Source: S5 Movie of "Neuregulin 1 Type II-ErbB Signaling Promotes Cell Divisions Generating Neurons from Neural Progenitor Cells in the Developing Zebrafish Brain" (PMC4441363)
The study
The authors ask how neurons are produced from neural progenitor cells in the optic tectum (midbrain) of living zebrafish embryos, and what ErbB signaling does in it, using the ErbB kinase inhibitor AG1478 and gene knockdown.

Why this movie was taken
To follow single labelled cells after the inhibitor is removed. Tg(pou4f1-hsp70l:GFP;SAGFF(LF)81C) embryos were injected with UAS:membGFP and UAS:mCherry, so scattered cells of the neural stem/radial glial lineage carry membrane GFP (green) and/or mCherry (red; both look orange-yellow). pou4f1-hsp70l:GFP, also green, marks post-mitotic neurons. AG1478 (30 µM in the methods) was added at about 25-28 hpf and washed out at 45 hpf in the methods; the caption gives 48 hpf, probably the imaging start (unsure). Single confocal panel: neuronal layer (NL, basal) at top, then sub-ventricular zone (SVZ), ventricular zone (VZ) and V (probably ventricle) at bottom. Numbers, letters, arrows, asterisks and the dotted line are the authors' annotations. 50 frames; printed clock 0 to about 12 h 46 min, about 15-16 min apart. No scale bar stated.

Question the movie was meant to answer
What do individual labelled cells do after inhibitor removal, and where are they over time?

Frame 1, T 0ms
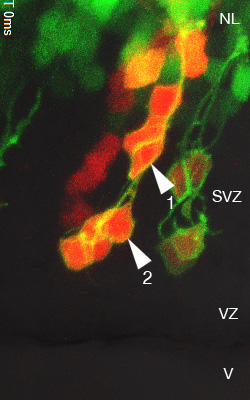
The optic tectum builds neurons along its apical-basal axis. In the vertebrate neuroepithelium generally, radial progenitors touch the ventricle with an apical process and reach basally with another. Their nuclei shuttle between the two and usually divide at the ventricular surface, while daughters leaving the cycle move basally and differentiate. ErbB receptor kinases, activated by ligands such as Neuregulin 1, influence radial glia and neuronal migration in other systems. Here AG1478 blocked them during early neurogenesis, and its removal tests whether affected cells can resume moving, dividing or differentiating.

At the start, the labelled cells form a column of clustered somata from the neuronal layer down through the SVZ, and the deep VZ beside the ventricle holds almost none. Cell 1 sits in an upper group and cell 2 in a compact, rounded lower group, with thin membrane-GFP processes bridging the two. A neighbouring, more weakly mCherry-labelled family has the same stacked arrangement and sends fine processes basally. Such tight groups may be sister cells that stayed together after division, though scattered labelling cannot prove lineage. The broad GFP-positive, mCherry-negative somata in the neuronal layer are probably pou4f1 neurons, so some differentiation has already occurred. One frame cannot show whether the clustered cells are stalled or what the inhibitor caused.

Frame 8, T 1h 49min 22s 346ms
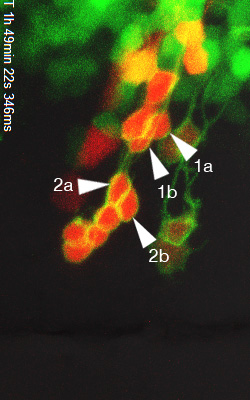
Cells 1 and 2 divide well away from the ventricle, so these clustered cells are cycling progenitors, or at least not post-mitotic, and not simply stalled. Both round into spheres by about 1 h 2 min, as mitotic cells do when cortical actomyosin tension and osmotic swelling make room for the spindle [PMC7423972]. Cell 2 has split into 2a and 2b by the next time point, and cell 1 into 1a and 1b by about 1 h 34 min.

The daughters lose the round shape quickly and stay in contact. 2a lies basal to 2b and tapers toward the membrane-GFP strand joining the two groups, which persists through mitosis, though its owner is unclear. This supports the idea that the clusters contain sisters.

In zebrafish spinal cord and telencephalon, the non-apical divisions followed live each yielded two neurons [PMC5356445]; whether tectal divisions do the same here is still open. The near-synchrony could reflect shared ancestry or release from the inhibitor; without untreated cells, this movie cannot distinguish them.

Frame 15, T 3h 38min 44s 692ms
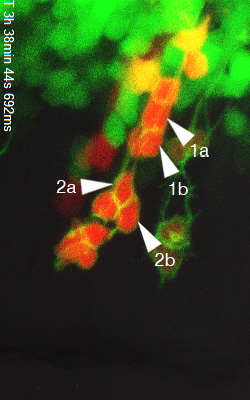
The daughters now rearrange rather than divide again: I see no further mitosis, and the sister pairs line up along the radial axis. 1a and 1b lie side by side until about 2 h 20 min and are turning by 2 h 36 min. By 3 h 7 min, 1a sits basal to 1b, against the next cell toward the neuronal layer. 2a stays basal to 2b and keeps a pointed basal end, probably a leading process following the membrane-GFP strand.

Over the same period the deep cluster splits. 2a, 2b and a third cell separate from three deeper cells, leaving a gap crossed by fine membrane strands. The deeper cells lose their smooth, rounded outline and become angular, and a weakly labelled neighbour extends a short apical process. Loosened cell-cell adhesion with renewed protrusion could explain this, and restored ErbB signaling is one possible cause.

Meanwhile the neuronal layer thickens toward the ventricle: unlabelled neighbours switch on or build up the pou4f1 reporter, one of them right beside the column, and the apical edge of GFP-positive somata advances by about one cell diameter. The deep cells' GFP does not rise over the same time, so this is probably new reporter rather than a change of focus. A cell in the neuronal layer grows a tapered basal tip and gains GFP, consistent with differentiation.

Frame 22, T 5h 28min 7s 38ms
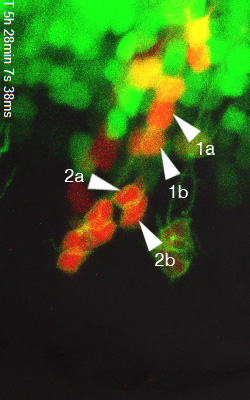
The deep cells exchange neighbours without dividing or moving net basally. Between about 4 h 10 min and 4 h 41 min, the third cell slides away from 2a and 2b and rejoins the deeper cells, which string out into an oblique chain by 4 h 57 min. The separation I described earlier was therefore reversible, and adhesion here looks dynamic rather than simply lost. 2a and 2b keep their broad contact, but 2a's basal point shortens and the cell tilts, which weakens my leading-process reading. Exploratory protrusion with cadherin-contact turnover would fit; neither is labelled.

1a and 1b hold their radial order while differentiation seems to reach the column around them. The cell basal to 1a doubles its GFP relative to mCherry (about 0.4 to 0.8), filling the soma rather than outlining it. 2a and 2b, which carry the same membrane GFP, stay near 0.25, so pou4f1 reporter onset is the likelier cause. 1b rises less (about 0.3 to 0.5), with a faint GFP-positive cell just apical to it that may contribute, and 1a hardly changes. A basally placed cell of the weakly labelled family also fills with GFP.

That family's apical process withdraws by the last time point, leaving a rounder cell. Stable ventricular attachment has not been re-established, and premitotic rounding is only a possibility.

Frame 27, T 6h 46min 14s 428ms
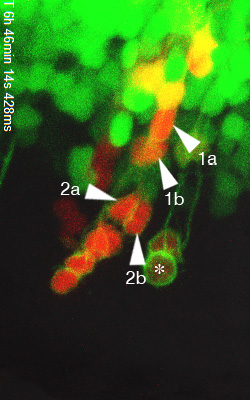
A third cell now appears to be entering mitosis: the deeper cell of the weakly mCherry-labelled family (asterisk) rounds up. It still carries short spiky protrusions at about 6 h 15 min, swells at 6 h 30 min and is a smooth sphere by 6 h 46 min, its membrane GFP forming a sharp ring. This strengthens the premitotic reading, although it has not yet divided. No apical process is visible, so it is probably another progenitor dividing away from the ventricle. Its basal neighbours, two cells separated by a membrane, keep their thin basal strands and do not round, so not all contacting cells cycle in step.

2a and 2b pivot around their shared contact, overlapping until about 6 h 15 min and then lying side by side, with 2a leaning toward the deep chain. The radial order I described for this pair was therefore temporary.

1a stays basal to 1b and lengthens radially. The cell basal to 1a climbs until its GFP nearly matches its mCherry, while 2a and 2b, with the same membrane label, stay near a quarter of it. Membrane GFP alone therefore does not explain the rise, and pou4f1 reporter onset is the better reading: this cell is probably becoming a neuron. The apical edge of GFP-positive somata keeps approaching, with bright new neurons beside the column.

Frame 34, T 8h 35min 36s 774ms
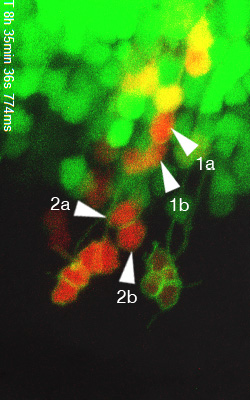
The asterisk cell completes mitosis away from the ventricle, confirming that it was a cycling progenitor. By 7 h 2 min it has become two equal spheres side by side at the same apical-basal level, so the cleavage plane ran roughly along the radial axis. Equal size does not establish equal fate.

Rounding begins to relax within about 15 minutes, and by 7 h 48 min the daughters are less round, one slightly more apical, and share a membrane-GFP-rich interface. They pack against their basal neighbours as a cluster of about four cells, whose basal strands persist. Division without dispersal could therefore build such clusters. At 8 h 36 min the cluster extends thin processes sideways and toward the ventricle, probably exploratory filopodia; none visibly reaches the ventricular surface.

Neuronal differentiation advances toward these dividing cells. The edge of GFP-positive somata moves one to two cell diameters apically while the upper column hardly shifts, and just basal to the asterisk family, among its strands, an mCherry-negative cell begins to show GFP. It is probably a cell switching on pou4f1 in place, though one moving into the plane would look similar.

2a and 2b rotate back into radial order, with 2a basal, so their side-by-side phase was also temporary. The deep chain stays together, and 1a remains basal to 1b. Neither labelled pair divides again.

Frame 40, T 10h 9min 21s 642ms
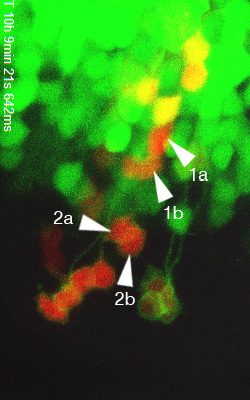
The deep cells stretch out as a chain without dispersing, so their contacts yield but hold. The apical-most cell rounds by about 9 h 6 min, pulls away on a narrow neck at 9 h 22 min, then becomes elongated and angular. Rounding might suggest mitosis, but no separate daughters resolve, so crawling or passive stretching is more plausible. At the chain's other end, the most basal cell grows a pointed process toward the strand beneath 2a and 2b, probably renewed basal exploration, though its soma does not follow.

2a and 2b keep rocking around their shared contact and finish partly overlapping, so their orientation is still not fixed. The asterisk cell's family loses its lateral process by 8 h 51 min and its apical one by about 9 h 6 min, so these lasted roughly half an hour at most, as filopodia do, while its basal strands persist. Its interfaces later blur, perhaps through focus.

The cell among those strands nearly doubles its GFP, consistent with a new neuron maturing at the SVZ border. The GFP-rich cell basal to 1a pulls out a tapered basal tip from about 9 h 38 min, probably a leading process or early neurite.

1a and 1b hold their radial order. Between about 9 h 22 min and 10 h 9 min, labelled cells throughout the column shift apically together by about a third to half a cell diameter, which is probably tissue growth or drift rather than migration.

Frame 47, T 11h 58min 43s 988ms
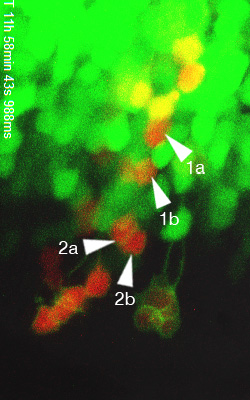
Sisters 1a and 1b finally part, a little over nine hours after their division. The elongated 1a still touches 1b at 10 h 40 min; by 10 h 56 min it has shortened against its basal neighbour and the contact is gone, and by 11 h 27 min a wider gap has opened, with a GFP-positive, mCherry-negative cell moving or brightening into it. 1a shifts slightly basally and 1b slightly apically, so a soma drawn basally after elongating, as in stepwise migration, is plausible, though crowding by neurons could also separate them. The separation is abrupt after hours of contact, which fits the release of a last adhesive attachment. The cell basal to 1a keeps and sharpens its tapered basal tip.

2a and 2b, by contrast, swing side by side at 10 h 56 min, then rock through oblique positions without parting. The part of the pair facing the neuronal layer, mainly 2a, gains GFP relative to mCherry (about 0.5 to 0.6) while 2b does not. This could be early reporter expression or overlap with the broad GFP-positive cell just basal to it. In the deep chain, the most basal cell now holds on only by a narrow contact and keeps its basal point, while the others align into a rod.

The asterisk family's membrane-GFP interfaces sharpen again, so their earlier blur was probably focus. I see no new mitosis.

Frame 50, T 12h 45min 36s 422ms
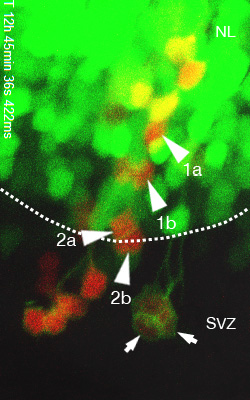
The labelled progeny end the movie spread across the differentiation boundary, having dispersed only partly, with no further division. By the authors' dotted line, 1a and 1b lie in the neuronal layer, 2a and 2b straddle its border, and the deep chain and the asterisk cell's family remain in the SVZ. 2a swings back to lie basal to 2b, their contact intact, while 1a and 1b stay apart. The GFP-bright rim on 1a's apical side is probably overlap with the adjacent GFP-positive neuron rather than reporter onset.

The sisters of pair 2 now differ: 2a carries clearly more GFP relative to mCherry than 2b. The excess peaks at 12 h 30 min, when 2a lies most deeply against the neighbouring neuron, and partly falls by the last time point. Overlap therefore contributes, and early pou4f1 expression in 2a is possible but unproven.

The most basal deep cell all but detaches from its chain and keeps its thin basal process, consistent with early migration, but its soma does not advance. The other three fold from a rod into a hook, still touching. The two arrowed cells, probably the asterisk cell's daughters, stay clustered, while a basal strand of that family thickens and branches near its base, suggesting renewed exploration. Without untreated cells, none of this can be assigned to restored ErbB signaling.

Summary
The optic tectum produces neurons from radial progenitors, and post-mitotic cells settle basally and switch on neuronal genes. After inhibitor removal, the labelled cells begin as stacked clusters from the neuronal layer into the SVZ. They are not all arrested: cells 1 and 2 round up by about 1 h 2 min and have divided by about 1 h 34 min, and the asterisk cell divides between 6 h 46 min and 7 h 2 min, all away from the ventricle. Their daughters mostly rearrange. 1a settles basal to 1b by 3 h 7 min and separates from it between 10 h 40 min and 10 h 56 min, while 2a and 2b pivot but remain in contact. The deep cells regroup into a chain, from which the most basal cell nearly detaches. Throughout, the layer of GFP-positive neurons extends apically, its edge moving roughly five cell diameters from 1 h 49 min to the end, and engulfs the upper cells. By 12 h 46 min, 1a and 1b lie in the neuronal layer, 2a and 2b straddle its border, and the other families remain in the SVZ.

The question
The movie partly answers it. Three labelled cells divide outside the VZ (up to 1 h 34 min; 6 h 46 min to 7 h 2 min), and their daughters exchange positions, part or stay clustered. The final frame places one pair in the neuronal layer, one at its border and the asterisk cell's probable daughters in the SVZ. No daughter is seen to divide again. Location is clearer than fate: 1a and 1b gain GFP only modestly, 2a gains some late, and neighbouring neurons overlap all three. Reporter onset is convincing only in cells whose birth was not filmed, chiefly the one basal to 1a. The paper's S1 movie, with no inhibitor mentioned, also shows SVZ divisions whose daughters become neurons, so dividing there is not in itself a drug effect. Without matched untreated or continuously inhibited cells, the movie cannot show that restored ErbB signaling caused these behaviours.

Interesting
First, 1a, 1b, 2a and 2b enter or reach the neuronal layer without net basal migration. From about 2 h on, none of them ends closer to the pial side, and 1b and the second pair end one to one and a half cell diameters nearer the ventricle, while the differentiation edge advances about five and passes over them. The deep chain moves apically by more than two while the uppermost cells hardly move, so the column also stretches as the tissue grows. The paper's S3 movie shows the same basal-to-apical build-up of neurons. I am fairly confident of the geometry; nuclear tracking relative to fixed ventricular and pial landmarks would separate growth from migration.

Second, cells in the upper column gain GFP relative to mCherry in an uneven order. The cell basal to 1a goes from about 0.2 at 2 h 5 min to 0.9 by 6 h 46 min, while 1a stays near 0.4 and 2a and 2b near 0.25. Because these cells carry the same membrane GFP, staggered pou4f1 onset, most basal first, is likely. Confidence is moderate, lower for 1b and 2a, which overlap neurons; a nuclear pou4f1 reporter with a membrane marker of another colour would separate the signals.

Third, 2a and 2b keep swivelling around a lasting contact, whereas 1a and 1b part within one 16-minute interval after nine hours together. Contact turnover may set when sisters disperse. The behaviour is clear, its cause is speculative; cadherin imaging and mosaic cadherin perturbation, with and without AG1478, would test it.

